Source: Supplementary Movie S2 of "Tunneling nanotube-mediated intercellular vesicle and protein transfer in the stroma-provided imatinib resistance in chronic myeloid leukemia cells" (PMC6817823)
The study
The authors co-culture human bone marrow stromal cells (HS-5 line) with human chronic myeloid leukemia cells (K562 line) and ask whether the two cell types communicate through tunneling nanotubes: long, thin membrane structures that connect distant cells and do not touch the substratum.

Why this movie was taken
It is part of the basic description of contacts between the two cell types. Living cells on poly-L-lysine-coated chamber slides were filmed by confocal microscopy (Leica SP8, 63x or 100x objective). Red is wheat germ agglutinin-Alexa Fluor 647, which labels the membranes of all cells. Green is cytoplasmic GFP, expressed only by the leukemic cells; stromal cells therefore show red without GFP. No drug treatment is mentioned for this recording. Single merged panel, 20 frames; no clock is printed and the frame interval is not known. The scale bar is probably 10 µm, as in the matching figure panel.

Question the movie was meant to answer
Do thin membrane connections arise between stromal and leukemic cells, and if so, how?

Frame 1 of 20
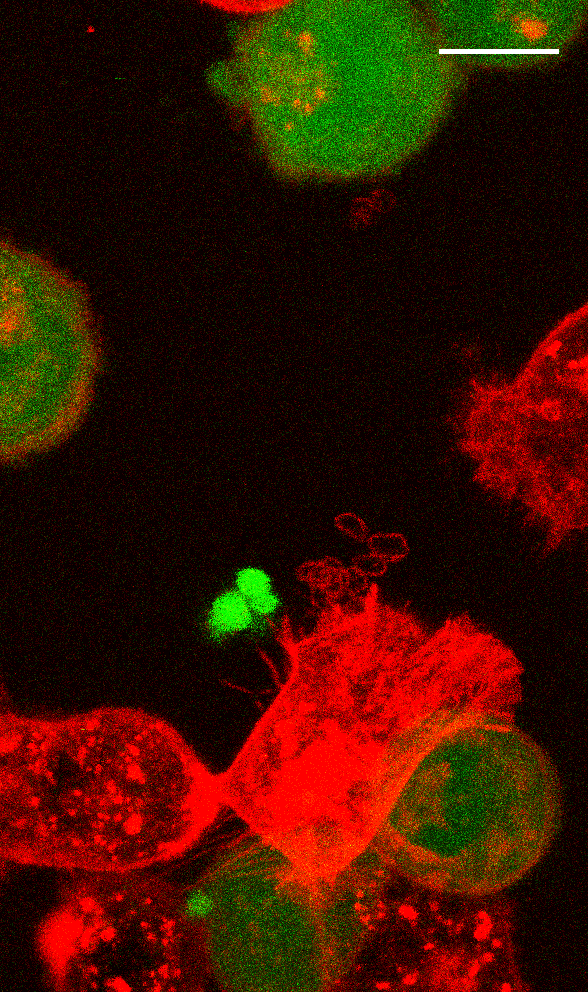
Bone marrow stromal cells normally anchor and support leukemic cells, partly through direct contact, and this co-culture asks whether the two also join through tunneling nanotubes. In other cells, such tubes arise either when an actin-driven, filopodium-like protrusion reaches a neighbour, or when touching cells move apart and draw out a membrane thread (PMC13237313); the movie could tell these apart.

At the start, the K562 cells are round, about 15–18 µm across if the bar is 10 µm, and filled with GFP, with WGA on their surface and in internal puncta that are probably endocytosed or Golgi membrane. The GFP-negative HS-5 cells are adherent and spread. The central one has a broad, ruffled lamella with several short, thin protrusions at its margin, either filopodia or retraction fibres. It is pressed against two leukemic cells, so close adhesion already exists, and it meets a stromal neighbour at a narrow neck. Fine, nearly parallel fibres already lie below this neck, some across the lower leukemic cell, so thin membrane strands precede any visible separation.

No thread crosses the roughly 35 µm between this lamella and the upper leukemic cell, although a nanotube outside the focal plane would be missed. WGA-outlined rings beside both cells are probably shed vesicles or blebs; the small, intensely GFP-positive bodies near the lamella may be fragments of a dying leukemic cell.

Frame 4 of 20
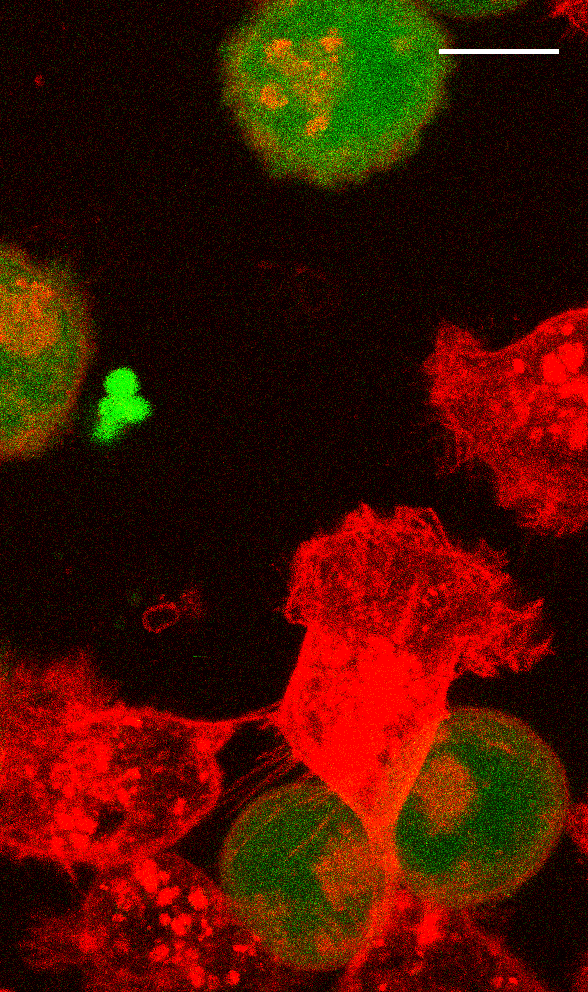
The central stromal cell is migrating away from its attachments, and the membrane it still shares with its stromal neighbour is being drawn out into a thread. Its ruffled lamella has advanced steadily by about 7–8 µm, probably by actin polymerisation, while its rear has narrowed to a tail wedged between the two leukemic cells. The short neck to the stromal neighbour has stretched into a thin strand about 5 µm long. The fine parallel fibres below it, already present at the start, stand out more as the two stromal cells part, and some still cross the lower leukemic cell.

The strand favours drawing-out over outgrowth, but so far between stromal cells. Whether the fibres are nanotubes or retraction fibres stuck to the substratum cannot be told from one plane. The lower leukemic cell has shifted a few micrometres the same way, perhaps towed by adhesion. No thread yet reaches the upper leukemic cell.

The GFP-positive bodies regroup and drift across the gap, and the WGA-outlined rings also move off, so both are probably loose debris rather than transferred cargo.

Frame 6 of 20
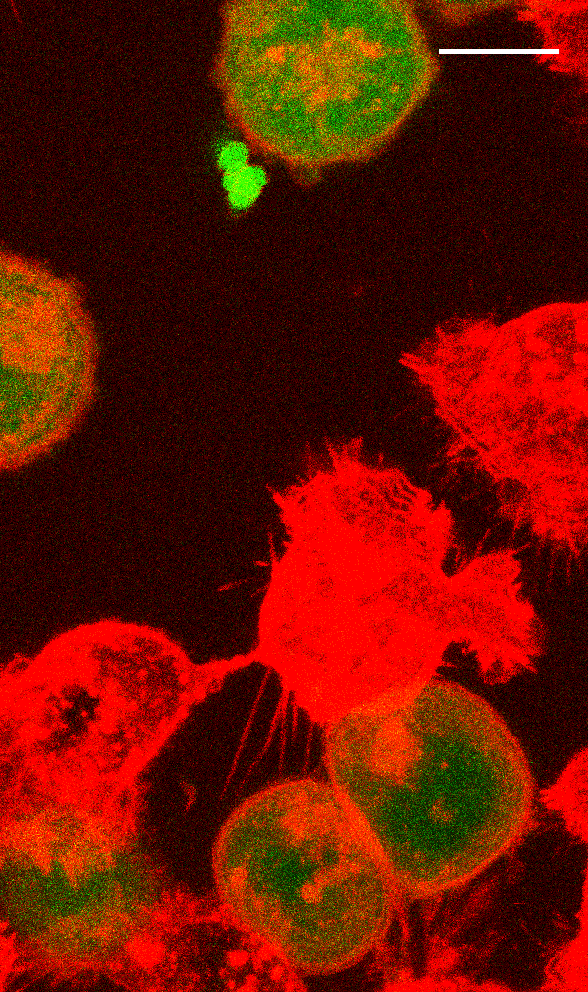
The central stromal cell has pulled its tail free while its front keeps advancing, and membrane fibres lengthen behind it. The lamella gains another 5 µm and puts out a side lobe. The tail thins and then withdraws from between the two leukemic cells, which now press together. This fits actin-driven protrusion with actomyosin contraction at the rear. The right-hand leukemic cell has shifted about 4 µm and still hugs the stromal rear.

The rear fibres now reach about 11 µm. They point toward the lower leukemic cell, but the longest seems to end on bare slide beside it, so at least some are probably retraction fibres; others reach its edge and could be attached to it. That cell stayed put, which weakens the earlier towing idea.

The stromal–stromal bridge persists without lengthening, because the neighbour has moved along too; its apparent thickening is uncertain, as WGA signal rose across the frame. No thread spans the roughly 21 µm to the upper leukemic cell.

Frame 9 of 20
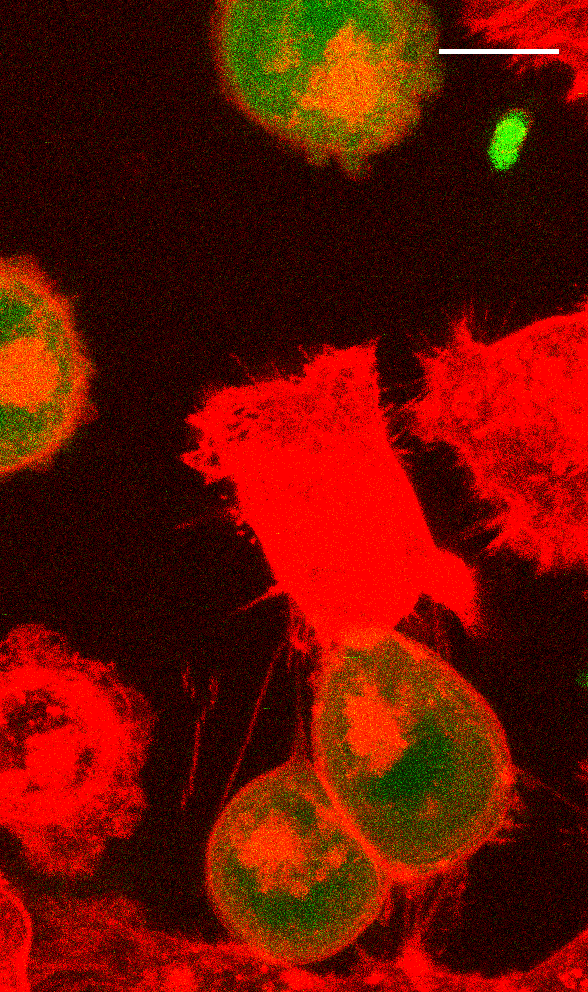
The central stromal cell has broken its bridge to its stromal neighbour, while thin threads trail from its rear toward the leukemic pair. Its front extended first while the rear held; the bridge thinned, then parted as the rear jumped about 5 µm forward, leaving a stub and the neighbour retracted. This fits stored tension released when an adhesion fails. Loose strands in the gap are probably remnants of the bridge or of the rear fibres. The side lobe also withdrew, leaving fine retraction fibres.

One rear thread now spans about 14–15 µm to the lower leukemic cell's margin. Its stromal end moved, yet its far end stayed within about 1 µm of where the earlier fibre ended on bare slide, so it is more likely a retraction fibre lying against that cell than a bridge to it. Another meets a small peak on the same cell, suggesting attachment under tension. The right-hand leukemic cell is stretched toward the stromal rear, so their adhesion bears load. On its other side, a faint thread follows a retreating stromal cell. All these strands appear where cells withdraw, which favours drawing-out, but substratum contact remains unresolved. Nothing spans the roughly 14 µm to the upper leukemic cell.

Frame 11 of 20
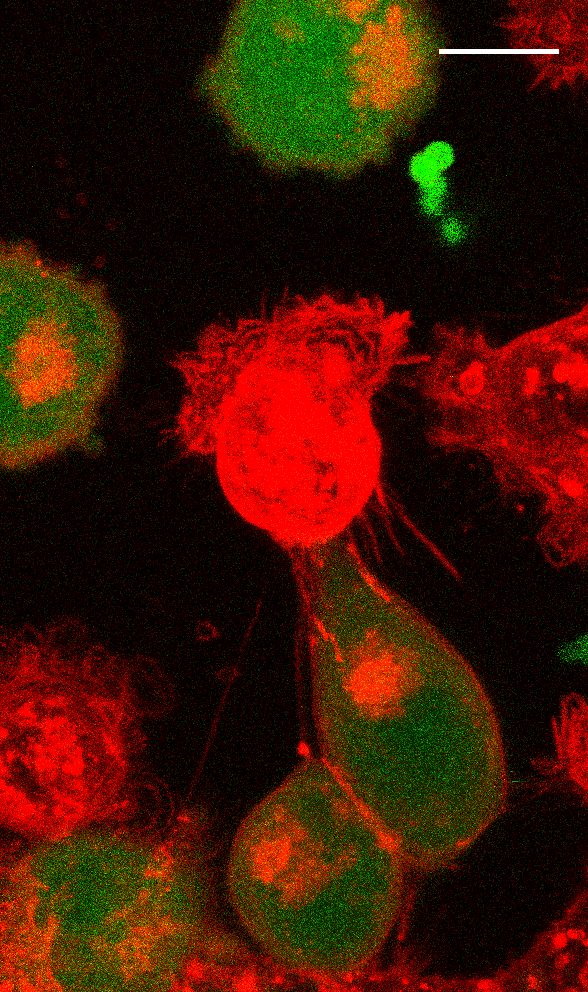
The stromal cell is pulling hard on the right-hand leukemic cell, and their adhesion holds. Its rear jumps about 7 µm while its front gains only about 4 µm, so the body shortens and rounds behind the ruffled lamella, as strong rear contraction would produce. The leukemic cell keeps its base in place and stretches into a teardrop about 29 µm long, with a GFP-filled neck about 3–4 µm wide, far thicker than a nanotube; GFP is not evident beyond the junction.

Beside the neck, membrane strands lengthen to about 17 µm, reaching a WGA-rich bead at the lower leukemic cell's peak. This is the best sign yet of a heterotypic thread forming by drawing-out.

The neighbouring 14 µm thread is gone. A more lateral one remains, its far end fixed on or near the slide as the leukemic margin shifts away, so it is probably a retraction fibre. The rear lobe withdrew, leaving fibres of up to 10 µm that end on bare slide, clearly retraction fibres. Nothing spans the roughly 10 µm to the upper leukemic cell.

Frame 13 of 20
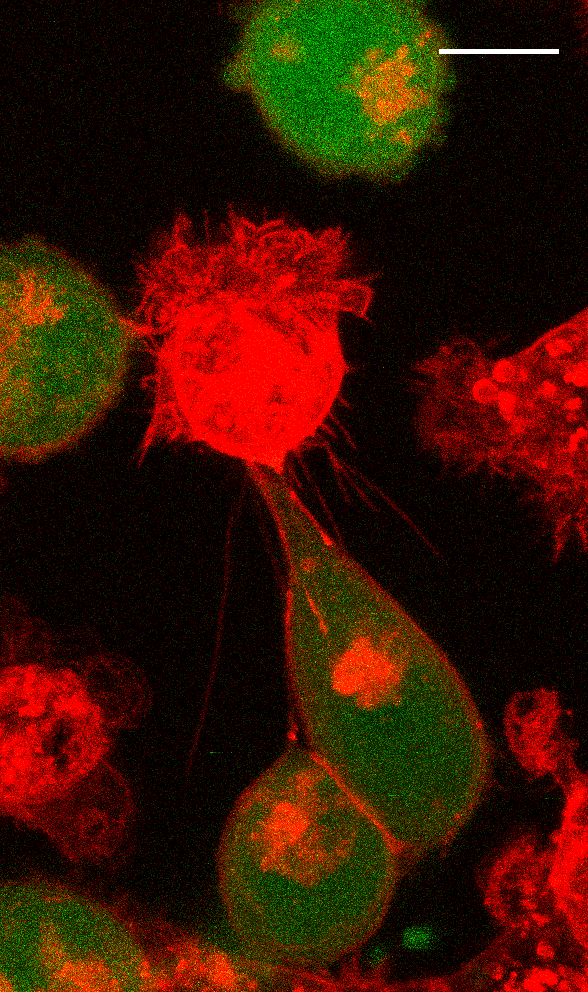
The stromal cell keeps crawling, and its adhesion to the right-hand leukemic cell holds, so the leukemic body itself is drawn into a narrower process. The stromal front surges first, about 5 µm, and the rounded rear follows, about 6 µm overall, ending in a small peg at the junction. With its base nearly fixed, the leukemic cell lengthens to about 35 µm and its neck thins to about 2 µm, thicker than a typical nanotube. GFP fills the neck and reaches into the peg, so the leukemic tip overlaps or indents the stromal rear there. WGA-rich streaks along the neck are probably stromal fibres stuck to it. A faint GFP spot about 1 µm across lies over the stromal rear at frame 12, some 5 µm from the neck, and is gone at frame 13; it could be a leukemic fragment or passing debris, too brief to count as transfer.

The strand toward the beaded peak now runs along the leukemic margin, so its independence is harder to judge. The lateral thread, about 25 µm long, clearly ends on bare slide after its leukemic neighbour retreats, marking it as a retraction fibre.

At its flank, the stromal cell newly touches the left leukemic cell through short projections, a contact made by protrusion. The upper leukemic cell remains unbridged.

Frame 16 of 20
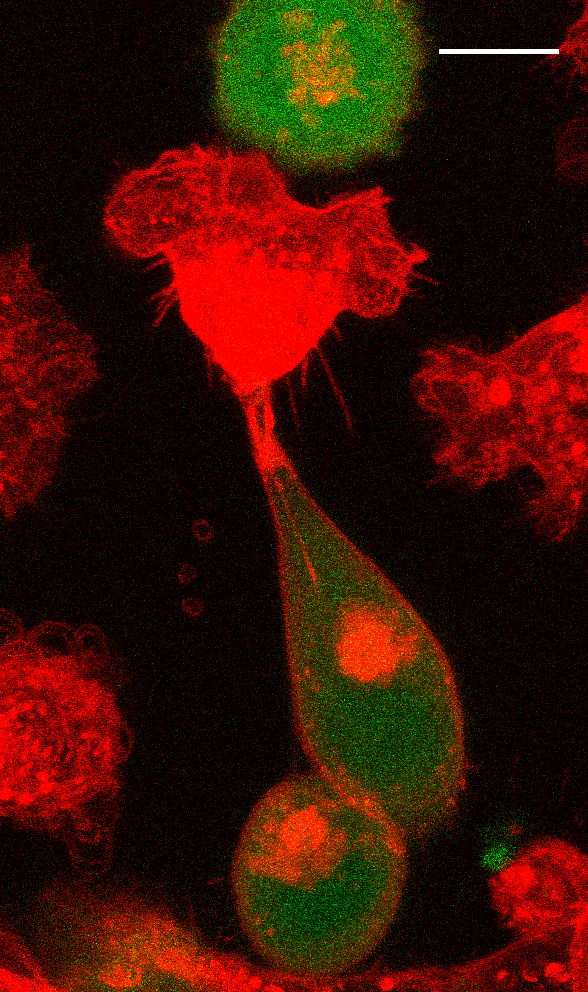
The adhesion still holds, and the advancing stromal cell keeps drawing out the leukemic cell, whose tip now narrows into a thin membrane bridge. The stromal rear moves about 7 µm ahead, tapering first into a tail, and the leukemic cell with its process lengthens from about 35 to 39 µm. The newest segment, about 7 µm long and 2–3 µm wide, has two WGA-rich edges with dim GFP between them all the way to the stromal rear. It is therefore a leukemic process that still holds cytoplasm; the bright edges, and a WGA-rich collar at its base, suggest a stromal sleeve around it. This is a heterotypic connection made by drawing-out, still thicker than a typical nanotube. Whether the two cytoplasms join, and whether it touches the slide, stay unresolved.

The lamella spreads into two lobes around the upper leukemic cell. One now reaches that cell's edge, though different heights could mimic contact.

The lateral retraction fibre breaks up. WGA rings lie near its path, but similar rings were already beside the intact fibre and in the gap from the start, so they need not come from it. The lower leukemic cell's peak rounds away, and a similar bead appears about 9 µm nearer the neck before it too is lost, as if that strand let go; this removes that nanotube candidate. The left leukemic contact was brief.

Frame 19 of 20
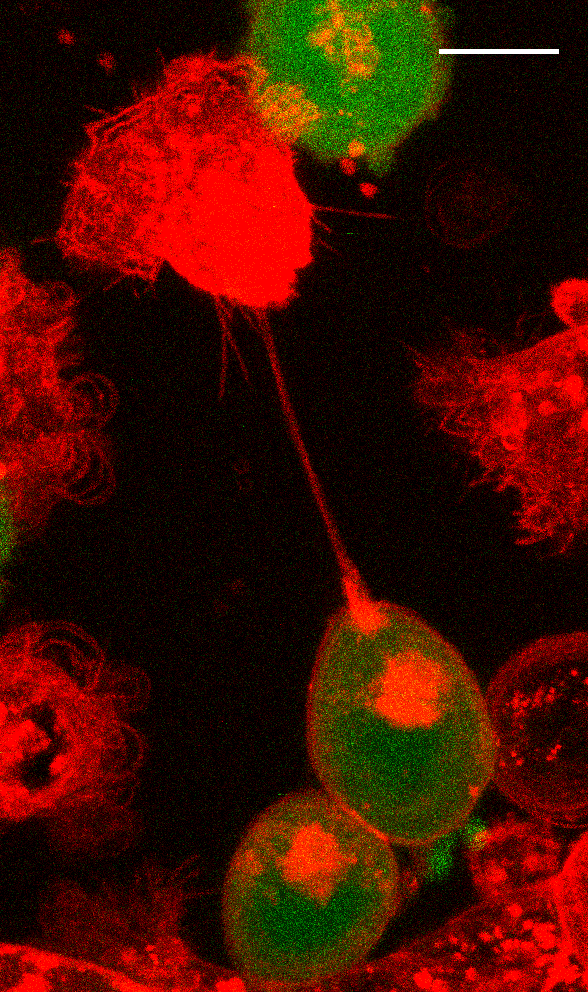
The leukemic process abruptly gives way and recoils, leaving a long, thin heterotypic thread between the leukemic and stromal cells. Until frame 18 the stromal rear crept ahead and the GFP-containing process stretched with it, reaching about 43 µm from leukemic base to a small GFP-positive knob at the stromal rear. By frame 19 the process has emptied, its WGA-rich collar has snapped back about 12–15 µm, and the body has rounded to about 21 µm with its base nearly fixed. Release of part of the adhesion probably let cortical tension restore the round shape; a round GFP-negative cell now touching its flank could also have disturbed it. Recoil lengthened the thread more than migration did.

A GFP-positive patch about 2 µm across remains at the stromal rear, 3 µm from the thread's root. It probably is the pinched-off leukemic tip, though one plane cannot show whether it lies on or inside the stromal cell.

The thread is about 23 µm long and 0.5–0.6 µm wide, without detectable GFP, and inserts on a WGA-rich cone, probably the old collar. It lies nearly straight, shifted sideways from the bridge's former path, which suggests it is taut and mostly off the substratum. This strongly supports nanotube formation by drawing-out, though an open channel is unproven.

The stromal cell withdrew one lobe, leaving retraction fibres, while the other kept overlapping the upper leukemic cell, making that contact more credible.

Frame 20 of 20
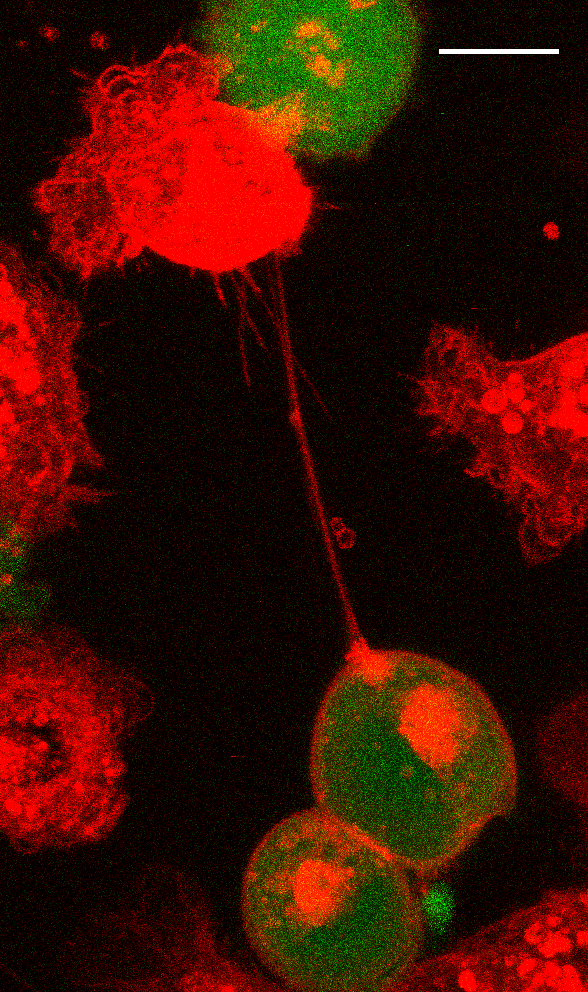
The heterotypic thread lengthens to about 33 µm while both ends hold, so it withstands further separation of the two cells. The stromal rear withdraws about 3–5 µm as its lamella keeps spreading away, and the leukemic anchor recedes about 4 µm as that cell finishes rounding and shifts slightly with its leukemic neighbour. The WGA-rich cone at the anchor flattens to a small patch, as if its membrane fed the thread or relaxed into the cortex.

The thread now bends slightly at a small bead. A finer fibre crosses it about 6 µm nearer the stromal cell and ends freely, so it is probably a retraction fibre and the bead is not a branch point. The bead could be a membrane swelling or a spot held by the slide, so my claim that the thread lies off the substratum needs caution. GFP is not detectable along the thread, with at most an uncertain trace in the bead. The GFP patch at the stromal rear is no longer seen; it may have left the focal plane or been shed or dispersed.

The upper leukemic cell still overlaps the stromal cell, but it shifts about 3 µm mostly sideways, much as it did before contact, so its motion does not prove adhesion. Overall, the movie shows a thin heterotypic connection drawn out of contact by separating cells; whether it is open, or transports cargo, remains unshown.

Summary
A migrating stromal cell that stays stuck to a leukemic cell turns their contact into a thin membrane thread. Frames give the timing, since the interval is unknown. At frame 1, the spread HS-5 cell is pressed against two round K562 cells. By frame 6, its lamella has advanced, probably by actin polymerisation, and its tail has come free while fibres stretch behind it. Its bridge to a stromal neighbour parts by frame 9.

Around frame 11, its rear jumps forward, probably by actomyosin contraction. The surviving adhesion pulls the right-hand leukemic cell into a teardrop, about 35 µm long by frame 13. The leukemic tip then narrows into a WGA-edged process with dim GFP inside, still joined to the stromal rear (frames 14–18), and the cell reaches about 43 µm. By frame 19 it has recoiled and rounded, probably by cortical tension after partial release, leaving a 23 µm thread and a small GFP patch at the stromal rear. The thread reaches about 33 µm at frame 20, while the stromal lamella overlaps the upper leukemic cell.

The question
The movie answers partly. A thin connection between a stromal and a leukemic cell does arise, and its origin is clear: the cells begin in contact and draw it out as they separate (frames 11, 16, 19 and 20). Stromal migration starts the separation, and leukemic recoil lengthens the thread most. No filopodium-like protrusion grows across a gap to form a lasting thread, though one example cannot exclude that route elsewhere. A companion recording (Movie S1) shows GFP-negative cells likewise parting from contact with threads between them.

The thread's length, straightness and apparent width of 0.5–0.6 µm fit a tunneling nanotube (50–900 nm wide, 10–100 µm long; PMC13237313). A single plane does not prove that it clears the substratum, and its bead could be a slide attachment. WGA cannot show an open channel. GFP is not detectable along the finished thread, so no transport through it is shown.

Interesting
First, both partners may keep a piece of the junction. A GFP patch about 2 µm across stays at the stromal rear after the recoil (frame 19), following a GFP-positive tip there (frames 17, 18), and a WGA-rich patch stays on the leukemic cell (frame 20). This would be trogocytosis-like exchange by tearing rather than flow through a tube. Confidence is moderate that the patch is leukemic and low that it lies inside the stromal cell: it is clear after release in one frame only, and GFP-positive debris is present. Separate membrane labels for each cell type, with z-stacks, would test this and show which cell supplies the thread.

Second, WGA rings about 1–2 µm wide lie near a broken retraction fibre (frames 14–16) and beside the thread (frame 20). Marrow stromal cells shed migrasomes from retraction fibres, and leukemic KG-1a cells take them up (PMC9926842). Here similar rings drift in the gap from frame 1, so blebs or debris are as likely; low confidence. Tetraspanin-4 labelling with faster imaging would help.

Third, WGA signal gathers into one compact cluster inside the right-hand leukemic cell by about frame 4 and in its neighbour by frames 8–11. It could be endocytosed WGA reaching recycling or Golgi compartments. Clustering is fairly certain, but contact-induced polarity is doubtful: the unstretched cell shows it too, and acute myeloid leukemia lines failed to polarise their centrosomes toward stromal cells (PMC12238381). Golgi and recycling markers, with K562 cells cultured alone, would separate these.

